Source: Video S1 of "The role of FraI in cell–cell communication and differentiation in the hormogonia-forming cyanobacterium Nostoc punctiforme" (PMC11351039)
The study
Nostoc punctiforme is a filamentous, multicellular cyanobacterium. It can form hormogonia, short filaments specialised for gliding-type dispersal with type IV pili and a secreted polysaccharide. The authors delete the gene fraI (Npun_F4142), found in a random mutagenesis screen, and examine the deletion strain's filaments, cell differentiation, motility and cell–cell communication.

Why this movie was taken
It is a time-lapse motility assay that follows individual filaments, alongside plate assays of whole colonies. Left panel: wild type. Right panel: fraI mutant (in-frame deletion). According to the methods, such assays were imaged with a dissecting microscope and camera; there is no fluorescent marker, and filaments appear dark on a bright background. The printed clock (minutes:seconds) runs from 00:00 to 20:00 over 81 frames, so about 15 s per frame if evenly spaced. Scale bar 200 µm in each panel. The paper does not state a light direction for this movie.

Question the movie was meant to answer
How do individual filaments of the two strains look and move, if at all, over 20 min?

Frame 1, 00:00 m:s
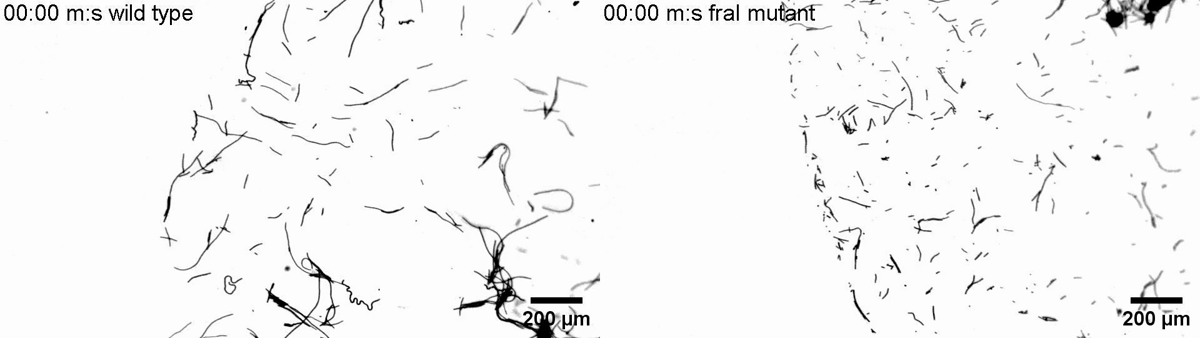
Nostoc punctiforme lives as chains of cells joined at their septa, where proteinaceous septal junctions let neighbouring cells exchange small molecules. To disperse, a vegetative filament can become a hormogonium: its cells divide without growing, the chain breaks into shorter filaments, and type IV pili at the cell junctions extend, attach and retract. With the secreted polysaccharide, they pull the whole chain along its long axis, so cells must push in the same direction. The movie asks whether filaments without FraI can still do this. "Fra" genes are named for filament fragmentation when they are lost, so a defect in holding or coordinating cells is a reasonable suspicion here.

At time zero the strains already differ in multicellular form. Wild-type filaments are often 100 to 300 µm long, some curved, looped or bundled, alongside shorter ones. The mutant population is mostly short pieces, many only 20 to 50 µm, probably around ten cells or fewer, although a few chains still exceed 200 µm, so adhesion between cells is not abolished. Short length alone does not identify hormogonia, since fragmentation would give the same picture. Both strains also form some dense clumps. Whether any filament is moving cannot be judged from one frame.

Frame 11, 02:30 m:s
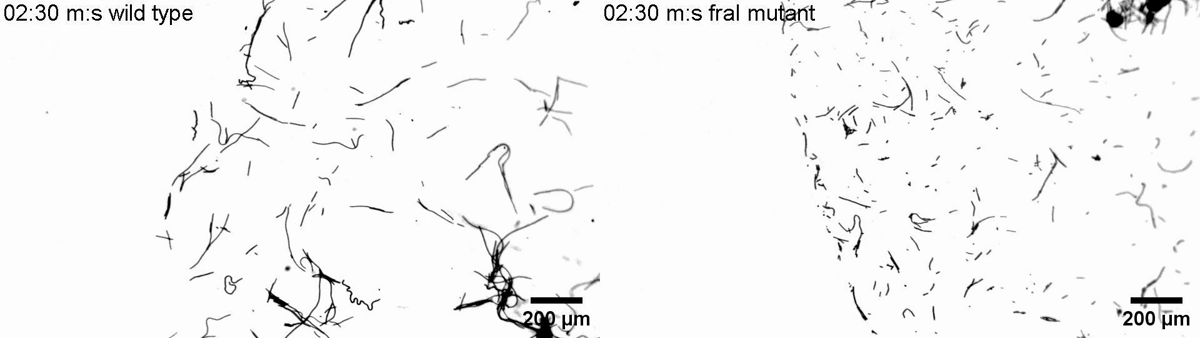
Some filaments of both strains are gliding, so loss of FraI has not abolished motility. In the wild type, one long wavy filament slides along its own axis while its front end curls upward at a short neighbour. Its rear advances about 75 µm in 2.5 min, near 0.5 µm/s. Another long filament extends its tip about 50 µm toward a short piece. Many neighbours and the nearby debris barely shift, so flow or drift is an unlikely cause. This fits pilus retraction acting along the chain. One wild-type filament bends into a deep U, probably because part of it is pushed forward while another part is held by adhesion or contact.

In the mutant, a curved chain deep in the field parts from its small hooked end at about 01:15. The longer piece then glides away along its arc at about 0.4 µm/s, comparable to the wild type. A septum may have broken, or two chains lying end to end may have separated. Other chains near the edge straighten, curl or close into a loop, and a few emerge from the dense clump. The short pieces are different: about three quarters of those 20 to 60 µm long stay where they were. About half of the 60 to 120 µm pieces also stay, against about a fifth in the wild type. Fewer mutant pieces than wild-type pieces of that length therefore seem to be actively gliding.

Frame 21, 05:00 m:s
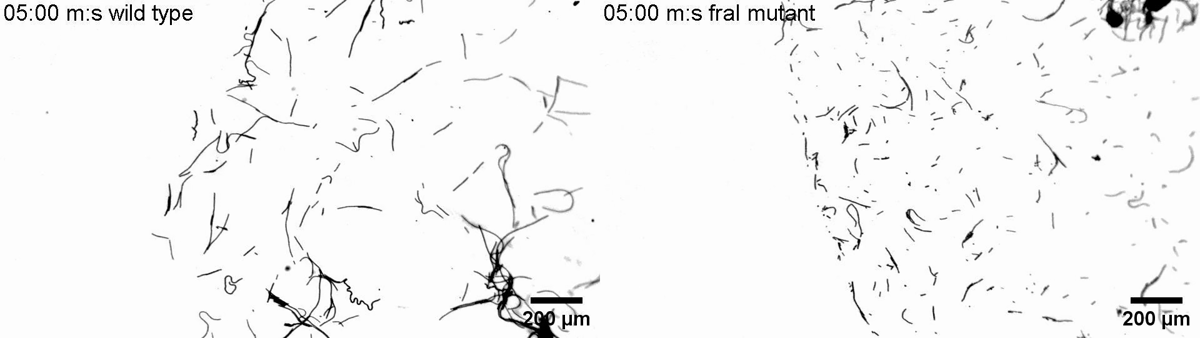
Wild-type hormogonia keep gliding, and contact with other filaments now shapes their paths. One filament advances until its tip meets a long neighbour, bends over within about a minute, and continues along it. Its rear moves roughly 70 µm in 2.5 min, again near 0.5 µm/s. Beside it, a filament slides up one arm of a V-shaped pair while the other arm stays put, and another withdraws its rear end from the edge of a clump. Because each chain follows its own axis and direction, propulsion must come from within the filament. Neighbours probably serve as guides, through pilus attachment or shared polysaccharide, although simple mechanical deflection would look similar. The U-shaped filament beside the crossing feeds around its bend, so one arm shortens.

FraI-deficient chains also glide at wild-type speed. A mutant chain about 250 µm long draws in its rear by about 65 µm, near 0.45 µm/s, while its front turns back in a hook, so its many cells are still pulling the same way. A short piece lying on it creeps in the opposite direction, which argues for independent propulsion. Chains lengthen out of the mutant clump too. Most short mutant pieces, about three quarters, again hold their place. The margins mostly stay put, although one mutant chain now reaches about 60 µm beyond the original edge.

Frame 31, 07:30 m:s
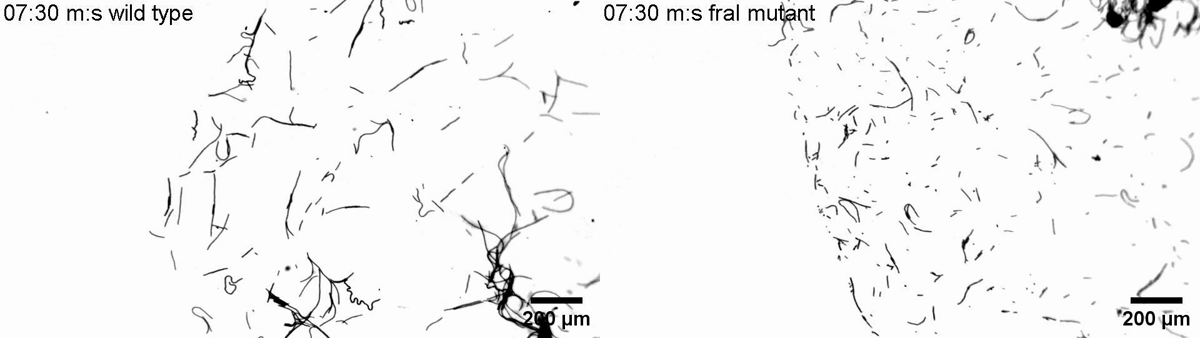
Wild-type hormogonia are now both joining and leaving shared tracks, so contact between them is reversible. The moving arm of the V slides free of its partner, straightens and travels about 75 µm to touch a short chain ahead, near 0.5 µm/s. A long filament shifts about 70 µm along its axis. At the crossing, one filament withdraws while another glides along its neighbour's line. A shorter chain descends onto that same neighbour and begins to curl on contact. Opposite directions so close together again argue against drift. Shared polysaccharide probably holds chains loosely enough for pilus pulling to peel them apart.

What looked like one wild-type filament also separates into two pieces around 07:00, and the gap then widens. This could be breakage at a septum, or two chains that had been end to end.

In the mutant, the long hooked chain keeps feeding around its bend, its rear advancing another 65 µm or so at about 0.4 µm/s. It leaves behind the short piece that had lain on it, which continues the other way, so some short pieces are motile. Loops and strands now push out of the dense clump, and a looped group near the edge opens. About three quarters of the 20 to 60 µm pieces still do not move measurably, and about 60% of those 60 to 120 µm long stay put, against about one in ten in the wild type.

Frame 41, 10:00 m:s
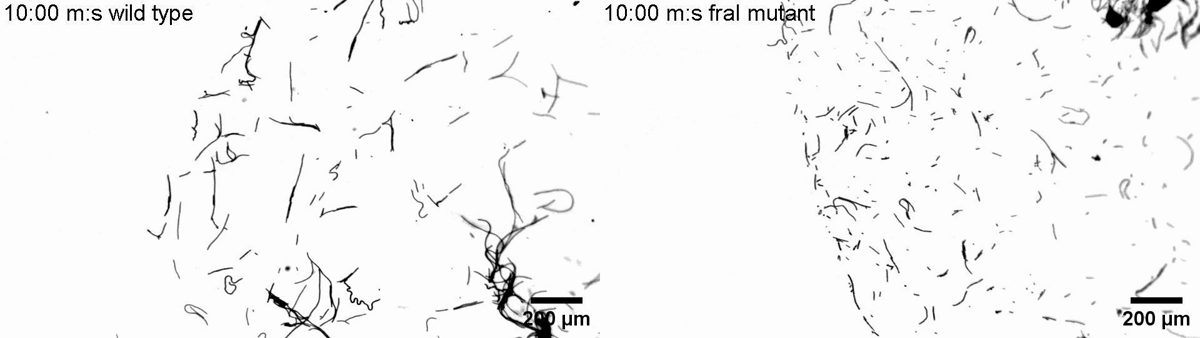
Wild-type hormogonia keep gliding, and contacts between them now produce bundling. The wavy rear of one filament is drawn in along a straight partner, leaving a thicker, shorter bundle. The arch-shaped filament nearby likewise feeds over its bend, so one arm shortens as the other thickens. Pilus pulling along the chain axis probably drives both, with surface polysaccharide holding the aligned chains together. Near the edge of the field, one of two parallel filaments slides about 65 µm past its nearly stationary partner, so lying side by side does not force chains to move together.

In the mutant, chains bundle as well: strands leaving the dense clump thicken and lengthen. A short piece peels away from the arm of the open loop while that loop changes shape, and a hairpin-shaped chain draws up and shifts about 35 µm. A curved piece about 50 µm long, the one that parted from a longer chain early on, is gliding nose to tail around a circle about 50 µm across. It covers roughly a fifth of the circuit here, near 0.2 µm/s, so a short fragment can propel itself persistently. It is an exception: about 80% of the mutant pieces of similar length stay in place, against half of the few comparable wild-type pieces. Local stillness among moving chains argues against flow.

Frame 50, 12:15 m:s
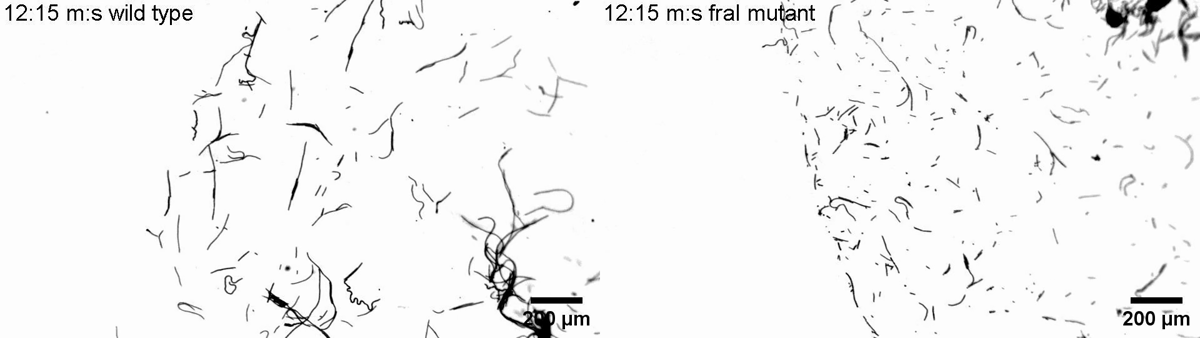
A mutant chain appears to come apart here. Deep in the field, the loop's closed bend is intact at 11:00 but open by 11:30. Just before, the trailing arm had stopped while the leading arm kept gliding, so pulling may have stretched and broken a septum weakened by loss of FraI, which would fit a fragmentation phenotype. However, two chains gliding end to end would separate in the same way, and the wild type gave a similar ambiguous split earlier. The short piece that had peeled from the loop's arm lines up with it again, so contacts between mutant chains are reversible too. Nearby, the small curved piece continues around its circle, having now covered about three quarters of a turn since 02:00. About 80% of the short mutant pieces stay put. Below the clump, a thick bundle advances its tip by about 50 µm.

Wild-type hormogonia keep gliding. One bundled filament slides about 50 µm along its axis, roughly 0.4 µm/s, and its tip bends over. The arch-shaped filament unfolds, its free end now pointing away. A zigzag chain by the lower clump has kept exactly the same folds since 00:00, while another chain slides along and away from its upper end. It is therefore not being buckled by the passing chain, and is probably stuck or immotile.

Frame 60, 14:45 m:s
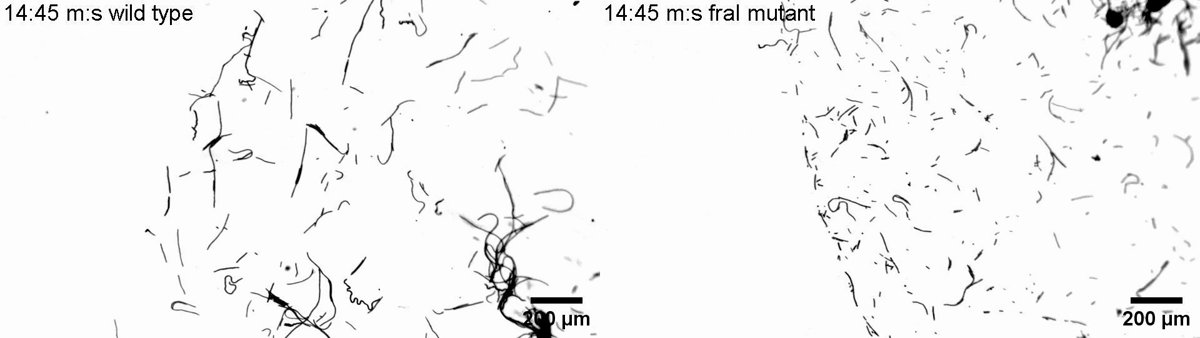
Wild-type hormogonia are again separating from chains that had looked continuous, in three places by 14:45. In the clearest case, a gliding chain carries its thickened overlap about 55 µm along the axis (roughly 0.35 µm/s) and leaves a gap behind it. A thickened overlap like this suggests that chains lay side by side and slid apart. The two thinner chains could instead have broken at a septum. Either way, separation under tension is not special to the mutant, which weakens the earlier suggestion of a FraI-related break there.

The arch-shaped bundle draws in its rear by about 70 µm while its thick middle moves much less, so the chains slide within it. Its front meets a short filament near 14:00 and then turns up along it. Another chain extends about 50 µm from a tangle to touch neighbours.

In the mutant, bundles keep extending from the dense clump; the thickest advances its tip about 58 µm, near 0.4 µm/s. A chain deep in the field reaches from a small bundle into a longer hook, and a loop near the edge reshapes. About 85% of the short pieces stay put. Most of each margin holds, but a chain of each strain has moved out past it, by roughly 125 µm in the mutant and 60 µm in the wild type. Both have curled into a knot at the leading end, probably because the tip stalled while the rest kept pushing.

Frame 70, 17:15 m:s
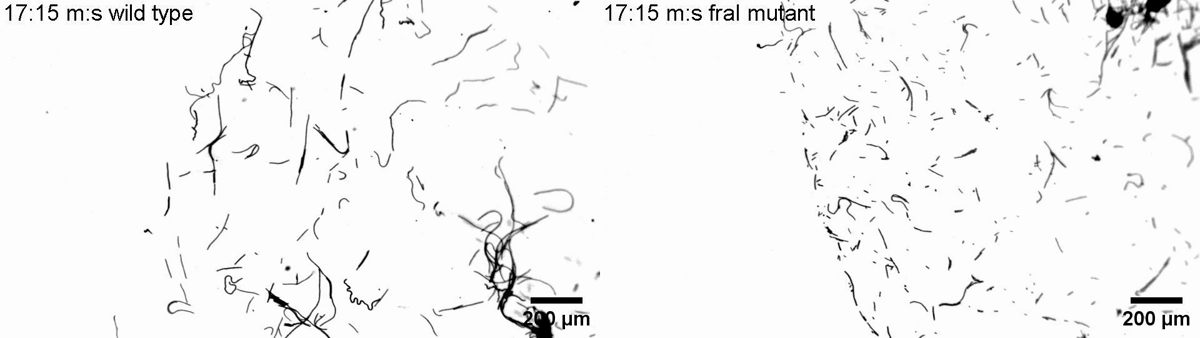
FraI-deficient chains continue to propel themselves at close to wild-type speed. Below the mutant clump, one chain steadily extends its free tip about 60 µm, near 0.4 µm/s, until it reaches a short chain, and the thickest bundle beside it advances at a similar rate. Nearby, the thin arm of a forked group draws in by about 50 µm, leaving a short piece behind while its apex thickens against a bent neighbour. Chains probably slide together there by pilus pulling, so longer mutant chains still seem to coordinate their cells. The small curved piece speeds up on its circular path and covers about a third of a turn, near 0.35 µm/s, so even a short fragment can approach wild-type speed. Such pieces are a minority: about 84% of the 20 to 60 µm mutant pieces stay put, against about half of the few wild-type ones.

In the wild type, the straight bundle slides about 50 µm past the arch's thick arm. Near the edge, a thin chain that had glided as one unit opens a gap at about 16:30. Its lower part moves on while the upper part stops. It showed no thickened overlap beforehand, so a septal break is plausible, although two chains end to end would look the same. Most of each margin stays in place.

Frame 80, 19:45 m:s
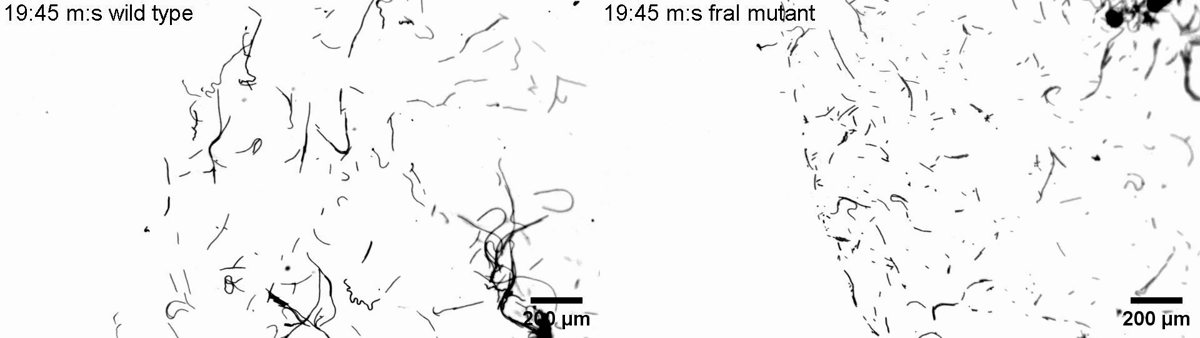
FraI-deficient chains still propel themselves in the last minutes, sliding together and parting as wild-type chains do. In a hooked mutant bundle below the clump, one trailing arm draws in by roughly 55 µm (near 0.4 µm/s) while the curved front lengthens. The other arm leaves behind a short piece that stays put. Nearby, one chain slides about 50 µm past the piece it had met at a corner, opening that contact, and another extends to touch a small hooked neighbour. A wavy chain lower in the field now shows a gap. A short piece already lay at that spot before the chain reached it, so parting of the two is likelier than a septal break. The small curved piece completes about one and three quarter turns of its circle since 02:00.

Wild-type hormogonia behave similarly: one straight filament shifts about 45 µm along its axis, a short chain closes a gap with one arm of the V, and a small loop tightens into a ring.

Over 20 min, then, loss of FraI shortens the chains without stopping the longer ones. It also goes with a large immobile fraction: about half of the mutant pieces 30 to 100 µm long never leave their site, against about a fifth of the wild-type pieces. Short length alone does not explain this, because the lengths are matched. Perhaps fewer become functional hormogonia, or local adhesion differs.

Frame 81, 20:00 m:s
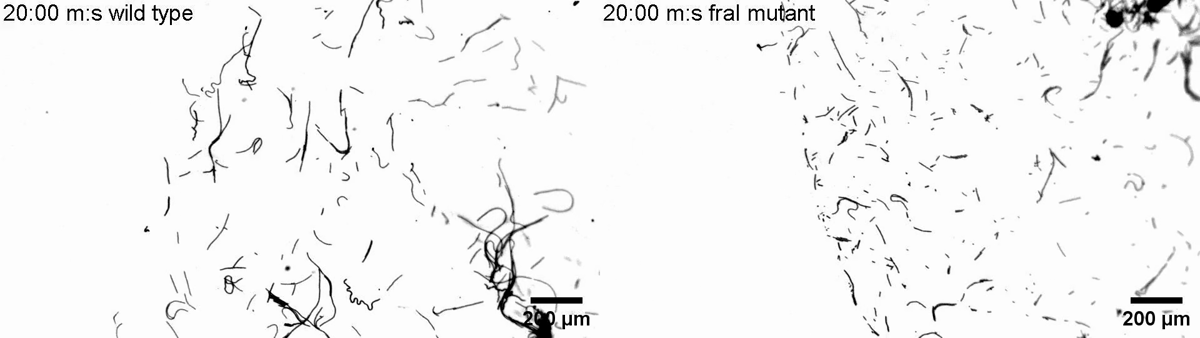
Neither strain visibly changes its behaviour in this last 15 s. A hormogonium gliding at the 0.4 to 0.5 µm/s measured earlier would cover only 6 to 8 µm, about the length of a cell or two and barely resolvable here. The stillness therefore does not mean pilus-driven gliding has stopped, and the small change in this interval is within the usual range for 15 s in both strains. In the mutant, the hooked bundle below the clump, the forked group and the wavy chain with its gap all keep their shape, and the short pieces around them stay put. The wild-type ring, V-shaped pair and arch likewise hold their form.

The end state therefore matches the previous note: FraI-deficient cells form mostly short chains, some longer ones glide and bend much as wild-type chains do, and about half of the short and mid-length pieces have not moved from where they began. FraI is thus not needed for pilus-driven gliding itself, but it may matter both for keeping cells joined and for how many pieces become motile. The movie shows neither septa nor pili, so it cannot say whether the immobile pieces lack pili, fail to coordinate them, or are simply stuck. How well whole colonies spread needs the plate assays.

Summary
*Nostoc* hormogonia are chains of cells that, as known from other work, glide by extending and retracting type IV pili that probably attach to secreted polysaccharide [PMC12288463]. At 00:00 wild-type pieces have a median length near 70 µm, many of them 100–300 µm; fraI mutant pieces have a median near 40 µm, with a few long chains. By 02:30 chains of both strains are moving along their own axes. Wild-type chains slide at roughly 0.35–0.5 µm/s, deflect at contacts (05:00), join and leave neighbours (07:30), and slide within bundles (10:00–14:45). Nearby chains move in different directions or stay still, so propulsion is probably internal rather than flow. Longer mutant chains reach about 0.4–0.45 µm/s from the first minutes, and bundles stream out of the mutant clump at 0.35–0.4 µm/s throughout. Most short mutant pieces do not move. Chains separate in both strains, including mutant chains at 01:15 and 11:00–11:30. Most of each margin stays in place; a few chains pass it. The same laboratory's assays use a drop of culture on agar under a cover slip [PMC12188702], so this margin is probably a drop's edge rather than a growing colony's.

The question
Largely answered for these two fields. Wild-type filaments are long, flexible and motile, and they bend, loop and bundle. FraI-deficient filaments are mostly short, and fewer of them move: in a typical 2.5 min, about 80% of the 20–60 µm pieces move less than 8 µm, against 46% in the wild type; for 60–120 µm the figures are 56% and 14%. Those mutant pieces that move are often slower, but the fastest match the wild type. FraI is therefore not essential for gliding. The wild type has few short pieces, the same pieces are counted repeatedly, and each strain is one field. The movie cannot show why mutant chains are short, or whether immobile pieces are vegetative fragments, unpiliated hormogonia or stuck.

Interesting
First, length alone does not explain the immobile mutant pieces, since length-matched wild-type pieces move more often. One mutant piece about 50 µm long circles 1.8 times at about 0.26 µm/s, so a short fragment can glide persistently. Confidence is moderate. Test by staining pili and polysaccharide in tracked pieces, and with mechanically shortened wild-type hormogonia.

Second, a wild-type chain near the lower clump keeps identical zigzag folds for 20 min while neighbours glide past, and chains of both strains that cross the margin stall and knot at the tip. The zigzag chain is probably immotile or stuck; the knots probably form where a tip is blocked while the rear pushes. Confidence is high for the shapes, low for the causes. Cut one end with a laser, or compare a pilus-motor mutant.

Third, continuous-looking chains part in both strains during gliding. Some partings are overlapping chains sliding apart, since a thick overlap travels with one piece (14:45) or the piece left behind was there first (19:45). Others, such as a thin wild-type chain at 16:30, may be septal breaks. High-magnification imaging with membrane and septal markers, counting breaks per septum in each strain, would decide.

